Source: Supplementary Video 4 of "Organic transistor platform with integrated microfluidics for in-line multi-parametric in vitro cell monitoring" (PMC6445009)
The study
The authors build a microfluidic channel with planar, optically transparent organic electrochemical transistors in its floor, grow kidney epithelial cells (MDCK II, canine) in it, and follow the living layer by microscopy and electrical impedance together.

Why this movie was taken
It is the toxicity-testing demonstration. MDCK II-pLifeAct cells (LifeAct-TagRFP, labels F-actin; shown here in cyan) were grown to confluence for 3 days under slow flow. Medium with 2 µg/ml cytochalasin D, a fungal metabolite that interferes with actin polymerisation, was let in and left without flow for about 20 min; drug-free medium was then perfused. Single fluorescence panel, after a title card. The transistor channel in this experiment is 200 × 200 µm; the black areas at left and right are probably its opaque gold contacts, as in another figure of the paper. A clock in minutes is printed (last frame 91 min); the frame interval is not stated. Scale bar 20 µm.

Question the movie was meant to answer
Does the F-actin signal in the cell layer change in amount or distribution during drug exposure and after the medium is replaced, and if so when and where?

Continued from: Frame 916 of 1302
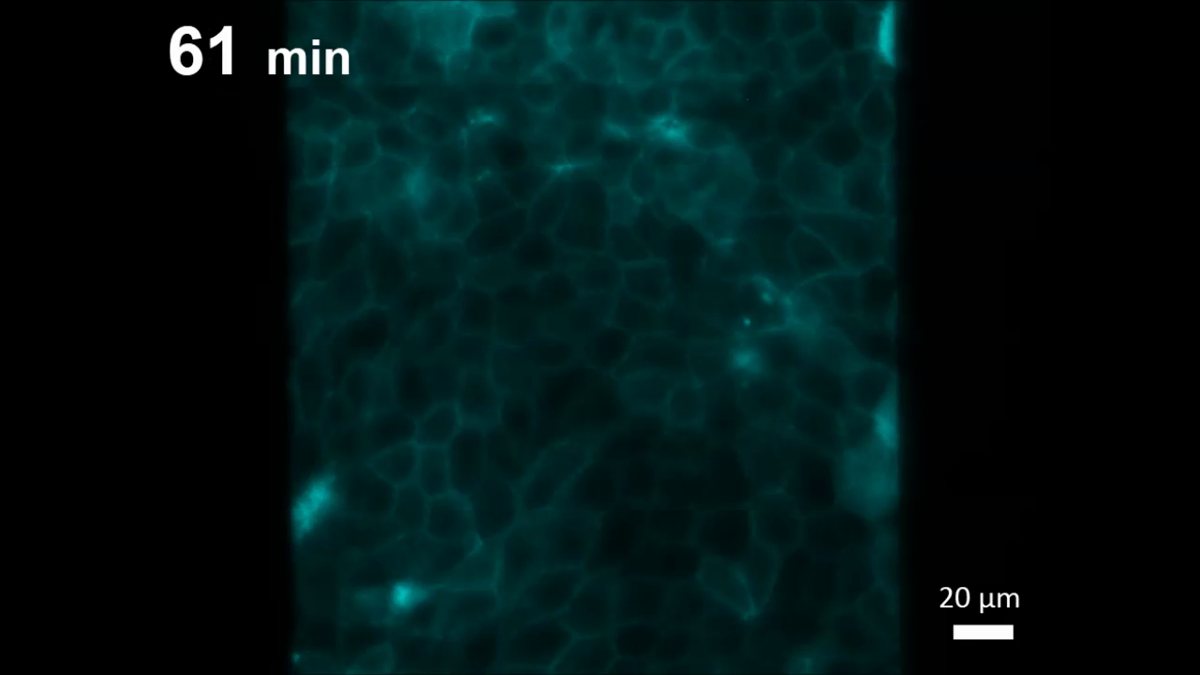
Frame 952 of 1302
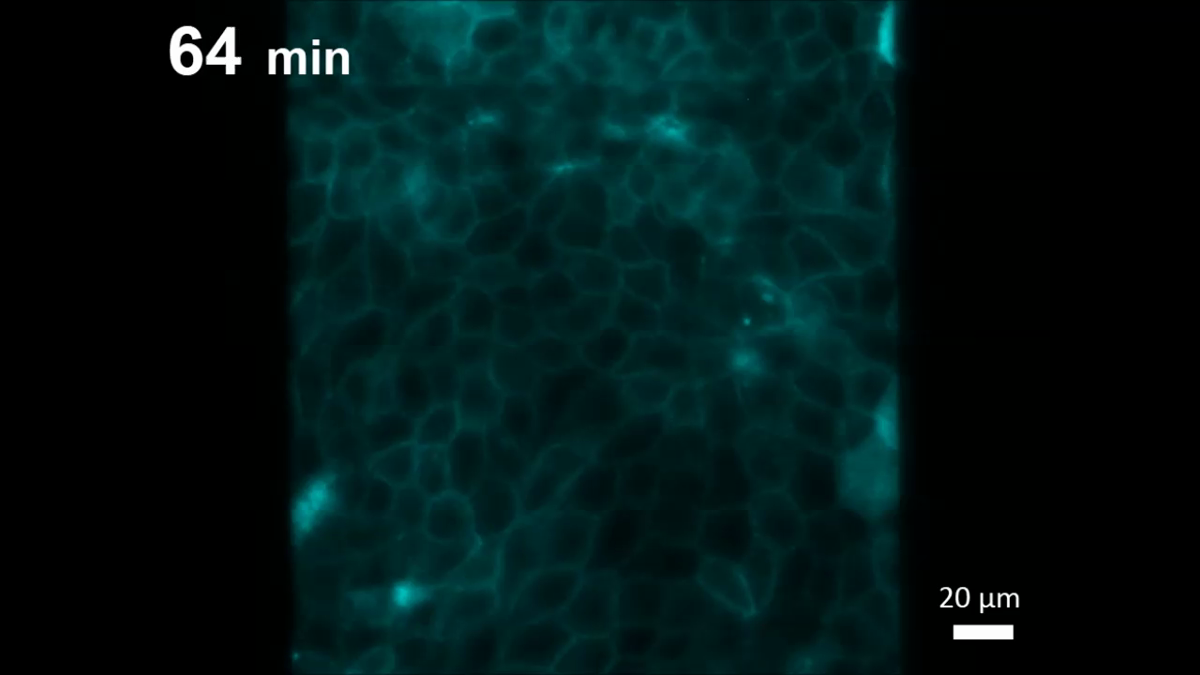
The MDCK II layer keeps strengthening its rebuilt cortical actin outlines. Between 61 and 64 min, LifeAct-TagRFP borders gain contrast in every part of the sheet, by roughly a tenth in all, without new beads, and the share of bead-like points along them goes on falling. A long upper-left contact, patchy at 61 min, is a continuous line by 64 min, so cells on both sides may be adding filaments along a junction that already existed.

The most abrupt gain comes between 63 and 64 min, in several distant groups at once. One lower-left cell changes from an angular to a rounder outline while its neighbours stay in place. So sudden and shared a step is not a burst of assembly; a refresh of the compressed video or a small focal shift explains it better. The slower gain around it has no such simple cause, because the edge of the left contact is no sharper than before.

Small upper foci soften slightly, but the larger clumps and the foci right of centre remain. These clumps may therefore be slow to dissolve, or belong to cells that do not recover.

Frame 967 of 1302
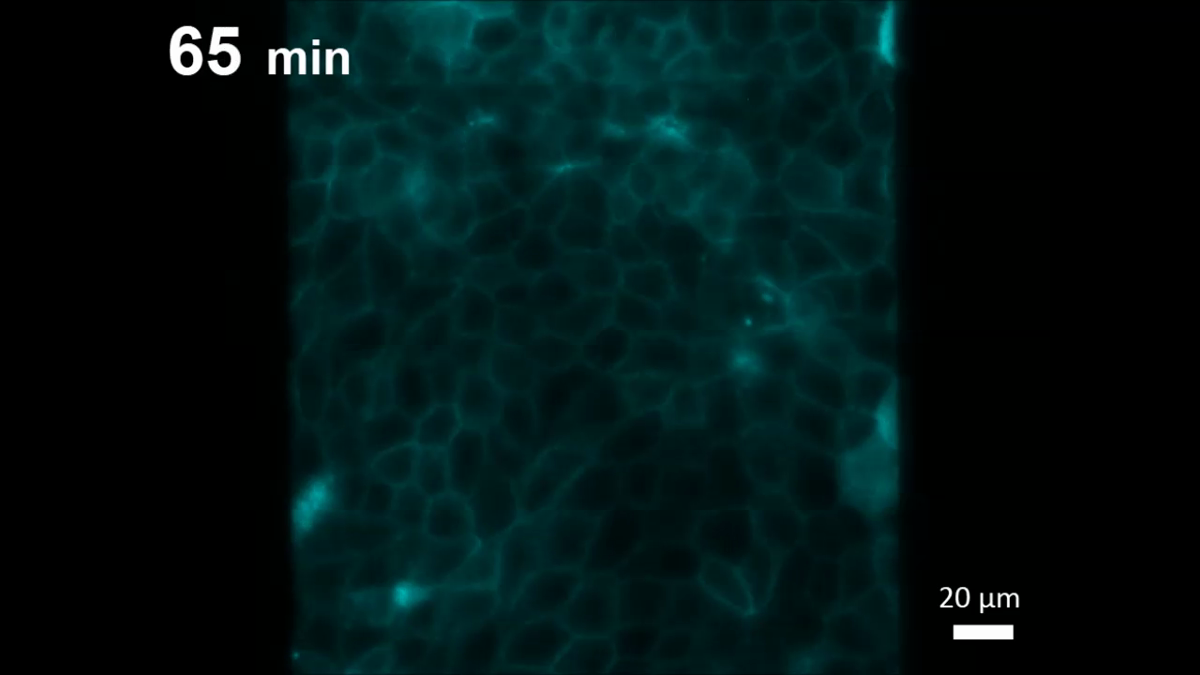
The MDCK II layer keeps its rebuilt cortical actin network through this minute, with no new clumps and the same neighbour contacts, so assembly at the belts is at least keeping pace with loss. The whole field dims by about a tenth between 64 and 65 min, in proportion in every cell, which points to illumination or display rather than to F-actin. Allowing for that, LifeAct-TagRFP borders stay as distinct as before, and slightly more so in the lower half. The long upper-left contact looks fainter mainly because of this dimming; relative to its surroundings it remains clearer than at 61 min, so the gain there has not been undone.

The lower-left cell that had rounded has a slightly more angular outline again. With its neighbours in place, a small change of focal level or of the compressed image explains that better than a change in tension.

The larger clumps and the foci right of centre persist essentially unchanged, so whatever holds them together outlasts the recovery of the borders around them.

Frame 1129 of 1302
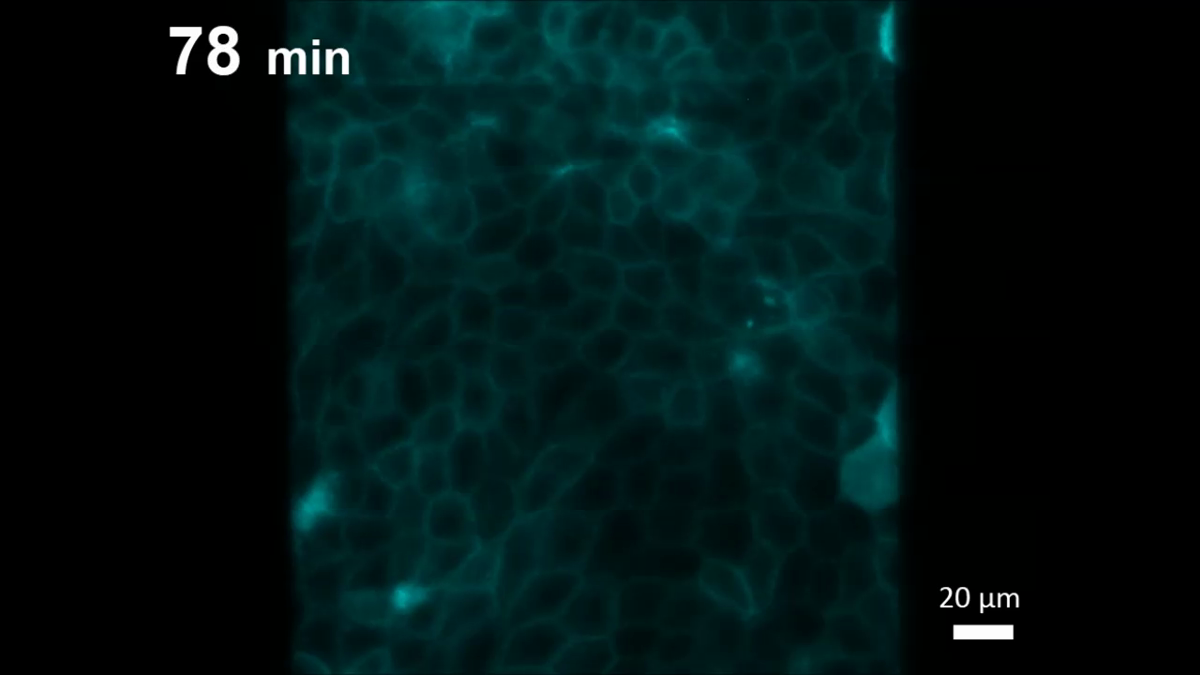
The MDCK II sheet completes the visible recovery of its cortical actin belts. LifeAct-TagRFP border contrast climbs further from 65 min to a maximum near 70 to 71 min, slightly above its level just before the break-up, and borders are smooth, with few bead-like points left. The edge of the left contact is no sharper at 70 min than during the break-up, so this gain is hard to blame on focus and favours rebuilt belts. From about 72 to 78 min contrast slips by roughly a tenth while that edge softens, so a focal shift probably begins here: the long upper-left contact fades as nearby curved outlines sharpen, and the bright cell at the right contact turns from a hazy profile into a crisp polygon. Balanced pulling between neighbours could also straighten such edges. Small cells beside the largest upper clump become easier to trace.

The upper clumps are not as fixed as I suggested. One grainy clump becomes a smoother short streak and a fainter neighbour nearly disappears, which fits slow disassembly but could also be focus. The largest clump and the foci right of centre persist, while the cell at the left contact broadens slightly, perhaps relaxing. Recovery of cell borders therefore looks more complete than recovery of these few cells; barrier function remains untested here.

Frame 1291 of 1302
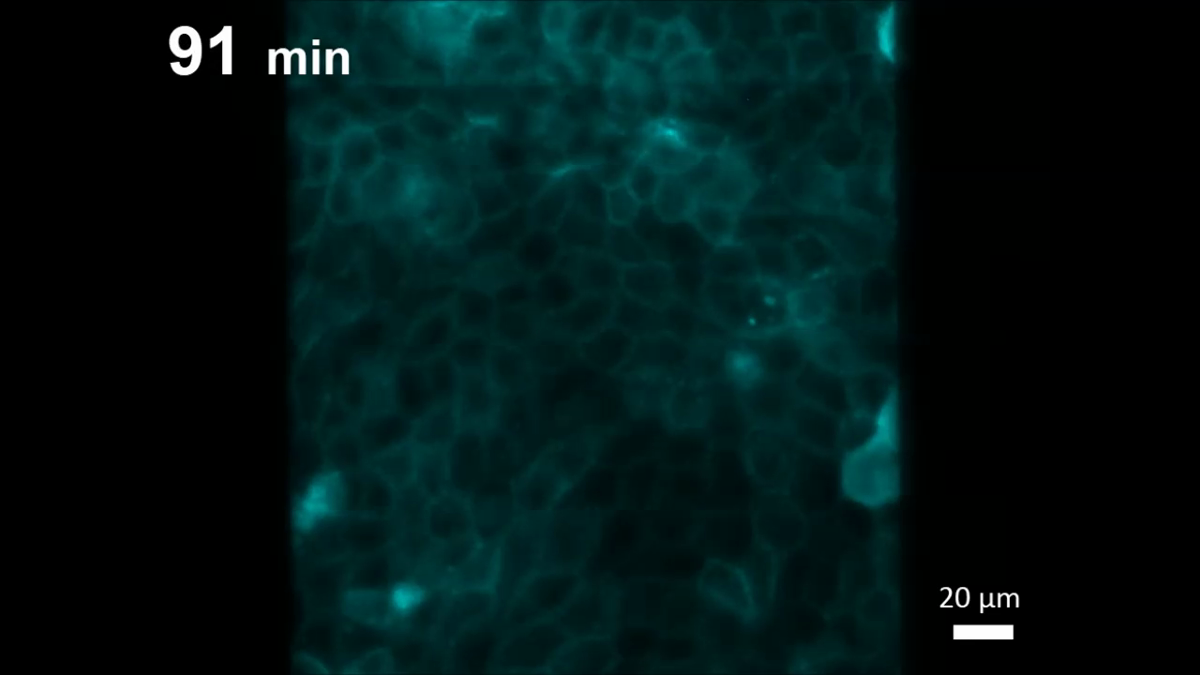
The MDCK II layer stays closed and shows no second sheet-wide round of actin breakdown. LifeAct-TagRFP borders lose contrast gradually, with a clearer step between 87 and 88 min, and by 91 min they are fainter through the left-centre and lower sheet, including the round lower-left cell. Bleaching is not the reason, because overall brightness rises slightly. Raised cells below the largest upper clump keep crisp outlines, the bright cell at the right contact keeps a sharply rimmed polygon much as it had at 0 min, and the edge of the left contact blurs. That pattern fits focus rising toward taller cells, though mild weakening of the belts cannot be excluded.

A few local changes are real or newly in focus. Single bright dots appear on borders above the foci right of centre by about 83 to 85 min, and by 88 to 91 min a short bright, beaded streak lies on a border beside them. This may be local clumping in an already damaged group. The cell at the left contact gains a dim rounded flank, perhaps spreading again.

The foci right of centre regroup slightly but persist, as does the largest upper clump. Overall, cortical F-actin was disrupted reversibly without visible loss of the sheet. Recovery of the seal would need the impedance record.

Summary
MDCK II cells seal a kidney-type epithelium by pulling on shared junctions through cortical actin belts, which persist only while filament assembly matches loss. From 0 to about 22 min the sheet stayed closed and LifeAct-TagRFP borders became easier to trace, partly through focus. Beads appeared on a few cells from about 15 min, but there was no widespread clumping. The brightest cell left the view at 22 to 23 min, perhaps pushed by moving medium. From about 26 min borders faded and broke, beads were most prominent at 27 to 30 min, and borders were faintest near 35 min. This fits cytochalasin D capping barbed ends while loss continues and, probably, myosin gathers the fragments. Continuous outlines returned from about 39 to 41 min. Recovery was partial at 48 min, quickened after 60 min and was fullest near 70 min, between neighbours that, where they could be followed, had kept their contacts. Assembly had presumably resumed as the drug left. Borders then softened to 91 min, probably from focus drift, without sheet-wide beading. A few clumps persisted.

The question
The movie answers partly. Distribution clearly changes: connected borders at 22 min become faint and beaded at 27 to 35 min, most plainly in the left half (beads) and across the middle (fading), then form smooth, continuous polygons by 64 to 70 min. At 91 min borders are fainter but not newly beaded except locally, so the main disruption looks reversible. Amount is not resolved: brightness falls by a third from 12 to 24 min, rises by over a third by 36 min, falls again by 61 min and then stays level, largely together in all cells. Bleaching alone cannot do this, so illumination, exposure or display must vary. Drug entry and washout are not marked. The disturbance at 22 to 23 min could be drug entering, or flow restarting after a static exposure that began near 0 min. There is no untreated control, and barrier recovery needs the impedance record.

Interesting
First, outlines rejoin between the same neighbours, and no holes open. Adhesions may survive actin disruption and template its rebuilding. I am fairly confident about the contacts that can be followed, less about the mechanism. Imaging E-cadherin and ZO-1 with F-actin in z-stacks, alongside impedance, would test it and show whether sealing lags.

Second, cells differ. Some bead minutes before the rest. The cell at the left contact condenses around dark spaces by 35 min and remains compact at 64 min, while surrounding borders recover. It could have stronger contractility or lasting damage. The shape change is clear; its cause is not. Blebbistatin, myosin imaging and a viability dye would separate these. The foci right of centre predate the response, so they are probably not drug-made.

Third, the brightest cell disappears, exposing closed epithelium beneath. It was probably a shed or loosely attached cell above the sheet; I am moderately sure. Z-stacks, a death marker and a drug-free flow change would test whether flow removed it.

